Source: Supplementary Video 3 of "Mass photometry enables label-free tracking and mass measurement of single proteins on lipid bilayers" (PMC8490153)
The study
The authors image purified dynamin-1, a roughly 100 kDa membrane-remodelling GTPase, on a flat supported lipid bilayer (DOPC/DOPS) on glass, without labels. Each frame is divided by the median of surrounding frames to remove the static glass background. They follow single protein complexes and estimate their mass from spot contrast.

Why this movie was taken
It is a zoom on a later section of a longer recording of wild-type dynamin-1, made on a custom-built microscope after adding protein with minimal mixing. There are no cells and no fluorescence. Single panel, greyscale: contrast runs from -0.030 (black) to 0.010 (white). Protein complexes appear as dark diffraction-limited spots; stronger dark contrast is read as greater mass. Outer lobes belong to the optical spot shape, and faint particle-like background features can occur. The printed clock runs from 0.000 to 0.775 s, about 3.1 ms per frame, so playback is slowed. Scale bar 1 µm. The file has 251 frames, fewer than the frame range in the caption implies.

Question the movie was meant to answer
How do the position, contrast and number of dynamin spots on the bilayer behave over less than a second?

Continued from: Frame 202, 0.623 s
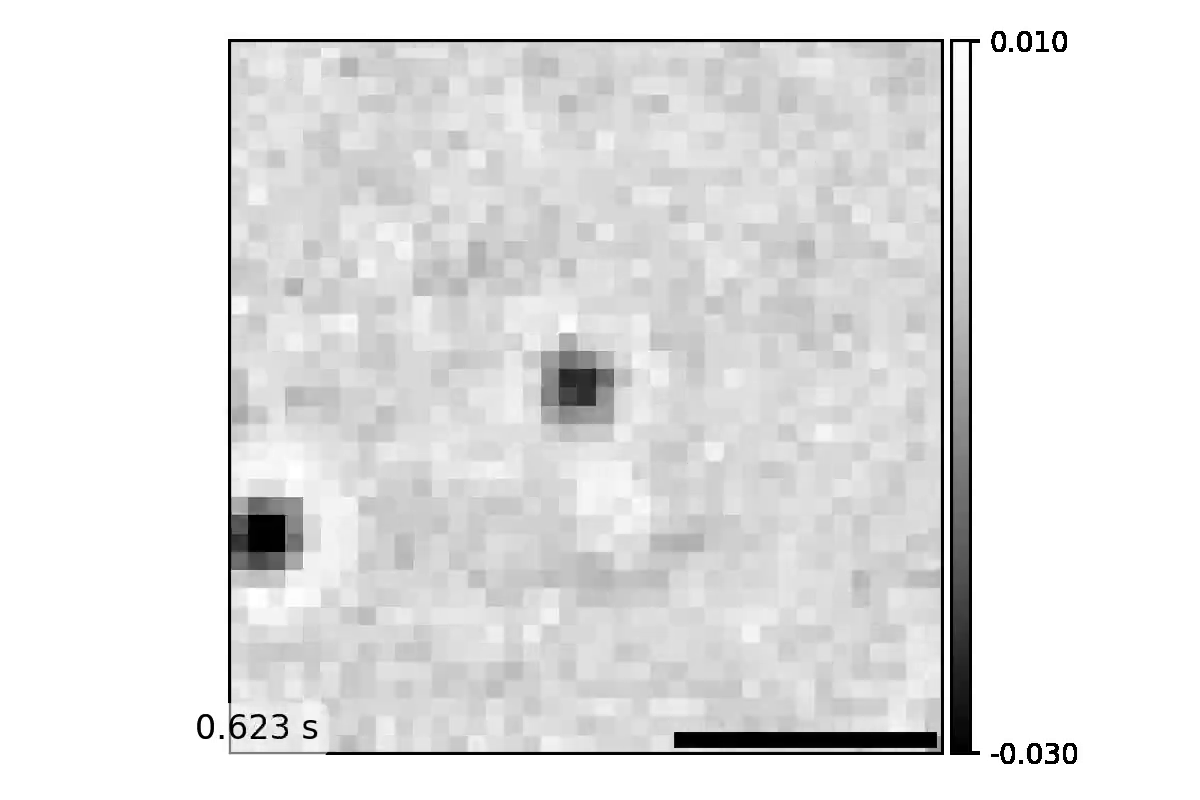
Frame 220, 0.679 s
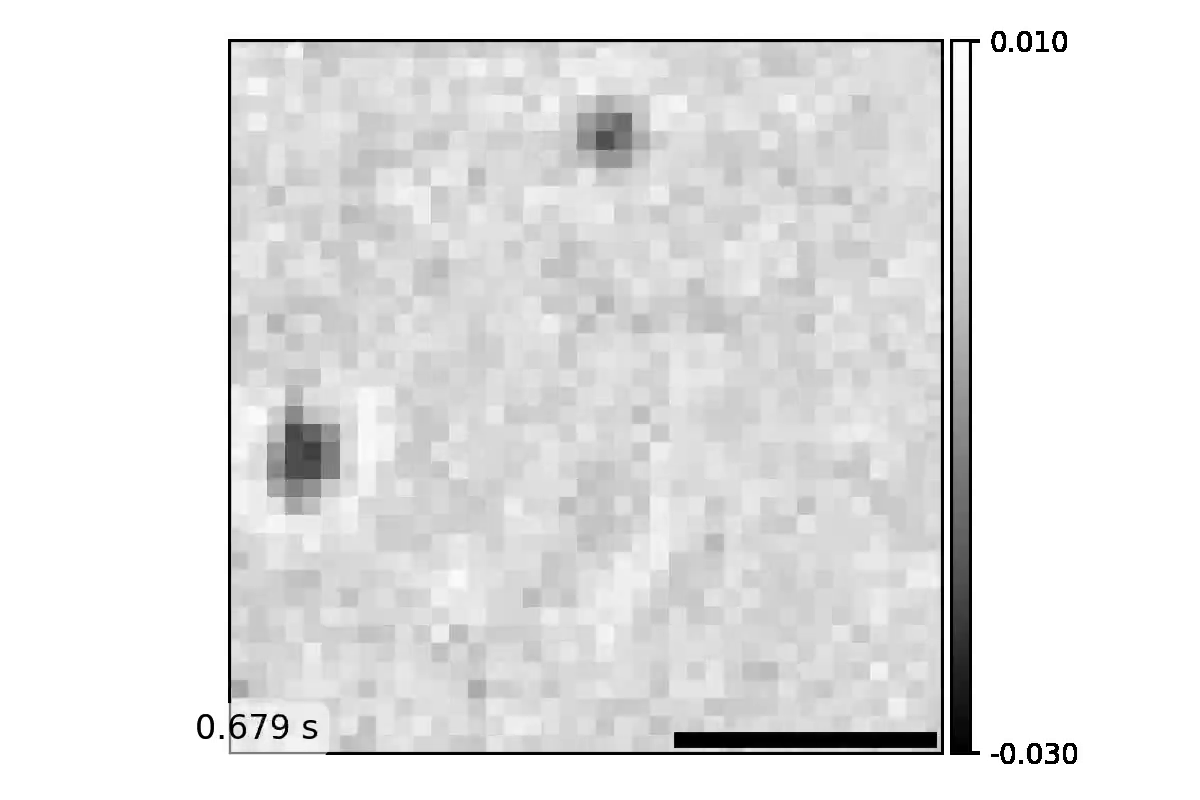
The inner dynamin-1 complex most likely stalls on the bilayer rather than leaving. It slides about 0.35 µm by 0.642 s while remaining dark, and then pales step by step at 0.645 and 0.648 s as it moves onto a fixed patch of reversed contrast. At 0.651 s the patch itself turns weakly dark, and that trace persists to 0.679 s. The patch was there beforehand and had the inverted shape of a single spot, lobe included. A median background largely ignores complexes that only pass [PMC8490154], so such a patch means that one later stays there for much of the background window, which then hides it. The timing of the fade points to the inner complex as that one. Some bilayer defect or contact with the glass probably holds it. No contact with the outer complex is seen.

The outer complex reaches the edge by 0.633 s, then wanders back in by about 0.35 µm from 0.642 to 0.679 s. It pales from 0.670 s and elongates by 0.679 s; motion blur or background subtraction could explain this without subunit loss.

A small complex appears only at 0.633–0.636 s. Another at 0.679 s is about 1.2 µm from the inner complex's last clear position, so it is more likely a new arrival than that complex returning.

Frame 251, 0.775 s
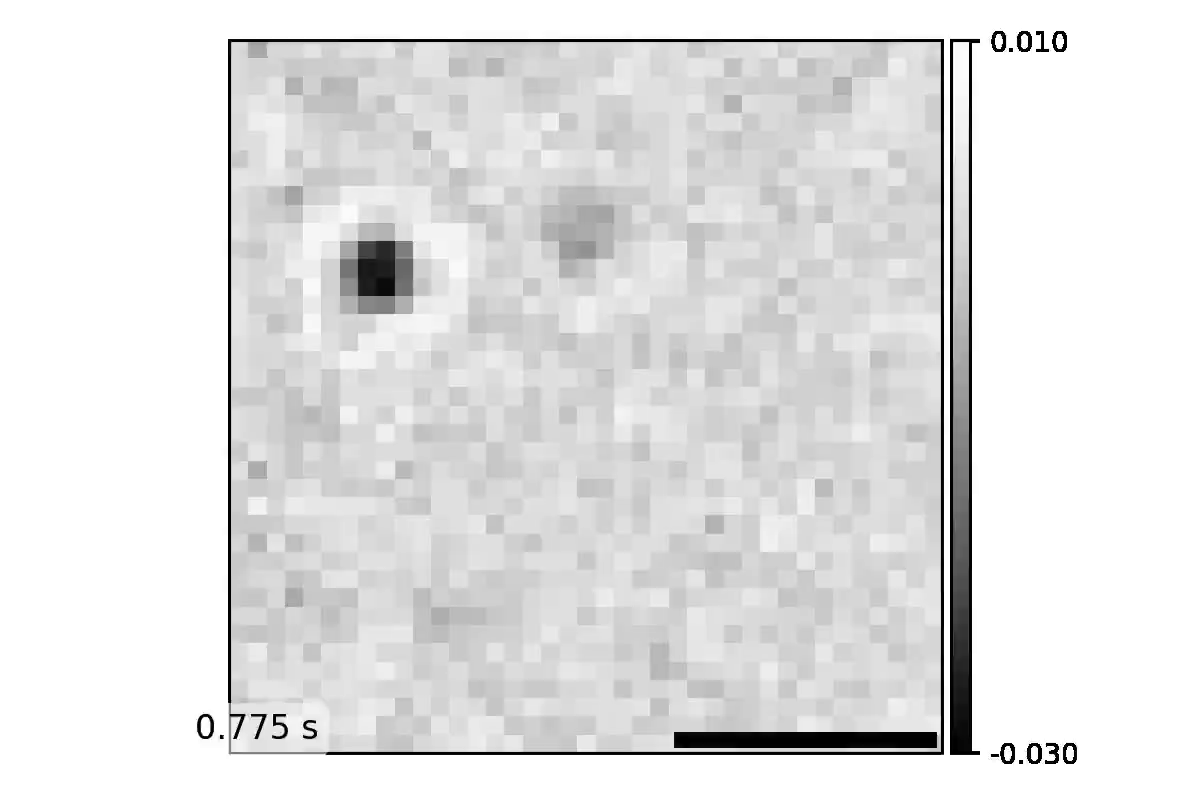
The outer large dynamin-1 complex keeps diffusing on the bilayer and regains its contrast. It wanders but is back near its starting point at 0.695 s, shifts by 0.10–0.14 µm between views to 0.726 s, then makes moves of about 0.34 and 0.27 µm separated by a near pause, ending about 0.75 µm from its start. It is compact again by 0.695 s and near the display limit from 0.726 s, so its earlier pallor was probably self-subtraction while it lingered, or blur. No complex is seen joining it.

The inner complex probably remains stalled: a trace at its site weakens gradually to the end instead of vanishing at one moment, and neither a strong spot nor a returning reversed patch marks a departure. Release late in the record cannot be excluded, because the background window now hides it.

Smaller complexes come and go. One stays nearly in place for five exposures, to 0.691 s. Another, followed from 0.738 to 0.763 s, wanders to about 0.6 µm from the large complex and is gone by 0.766 s; a fainter one lies elsewhere by 0.769 s. Exchange with solution or fast sliding fits this turnover; net assembly is not shown.

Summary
Dynamin-1 binds the negatively charged bilayer and slides with its fluid lipids, while stalk contacts known from other work can join molecules into larger assemblies. With no membrane neck to wrap, its complexes here wander, come and go, meet and sometimes part. From 0.000 to 0.431 s, one large oligomer diffuses in uneven, reversing steps with long pauses. Smaller complexes around it appear and vanish within milliseconds to tens of milliseconds; two pairs probably overlap briefly (0.034–0.053 and 0.226–0.236 s), and a few complexes hold nearly still for longer.

By 0.437 s the oligomer has most likely split into two. The pair merges into one spot at 0.474–0.493 s, is apart by 0.496 s, and then wanders independently, as at 0.564 s. From 0.645 s the inner complex fades as it moves onto a site where it most likely stalls and is subtracted as background. The outer one remains to 0.775 s, near the display limit. Nothing shows that GTP hydrolysis drives these changes, and no steady growth is seen.

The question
The movie answers this partly. Position is clear: the large complex moves by reversing steps, usually under 0.1 µm per exposure, with pauses (0.025–0.109, 0.329–0.353 s) and one longer run (0.267–0.276 s). This is diffusion at about 0.2 µm²/s overall; the two products each diffuse at about 0.5 µm²/s. Faster pieces fit fewer lipid contacts after a real split, though the parent's pauses account for part of the difference. Number fluctuates without a steady trend: small complexes leave by 0.329 s and return by 0.338 s, while one large complex becomes two.

Contrast is least certain. The parent is saturated, but the unsaturated rim of its spot suggests a true contrast near -0.07 to -0.08, against about -0.03 to -0.035 for each product, so the masses roughly add up. Motion blur and background subtraction also change contrast, so small subunit gains or losses cannot be read. The split is probable, from one event.

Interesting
First, the large oligomer travels as one round unit for over 0.4 s, then parts, and its pieces merge for only about 20 ms. I am fairly confident of the parting. True rebinding is doubtful: after two compact exposures the merged spot is stretched and turning, as for neighbours about 0.15 µm apart, whereas a joined pair of the ΔPRD variant in the comparison movie stays round for about 0.4 s. Unsaturated raw contrast should show whether masses add up exactly; interface mutants and nucleotide-free, GTP and GMPPCP conditions would test the mechanism.

Second, some small complexes stay nearly still (0.031–0.102, 0.081–0.189, 0.335 to about 0.540 s) while larger ones move, so size alone does not set mobility. Bilayer defects or glass contact probably pin them. Other complexes seem to jump 0.35–0.45 µm in 3–6 ms, which could be brief hops through solution, as reported for membrane-bound C2 domains [PMC4671060], or exchange. Moderate confidence; mapping repeated stops, and repeating on a cushioned bilayer, would test pinning.

Third, the inner complex pales exactly as it reaches a reversed-contrast patch that had been growing for about 0.3 s, pointing to a long stall rather than release. Fairly high confidence for the stall, lower for how long it lasts; reprocessing the raw frames with a longer or earlier background window would distinguish them.

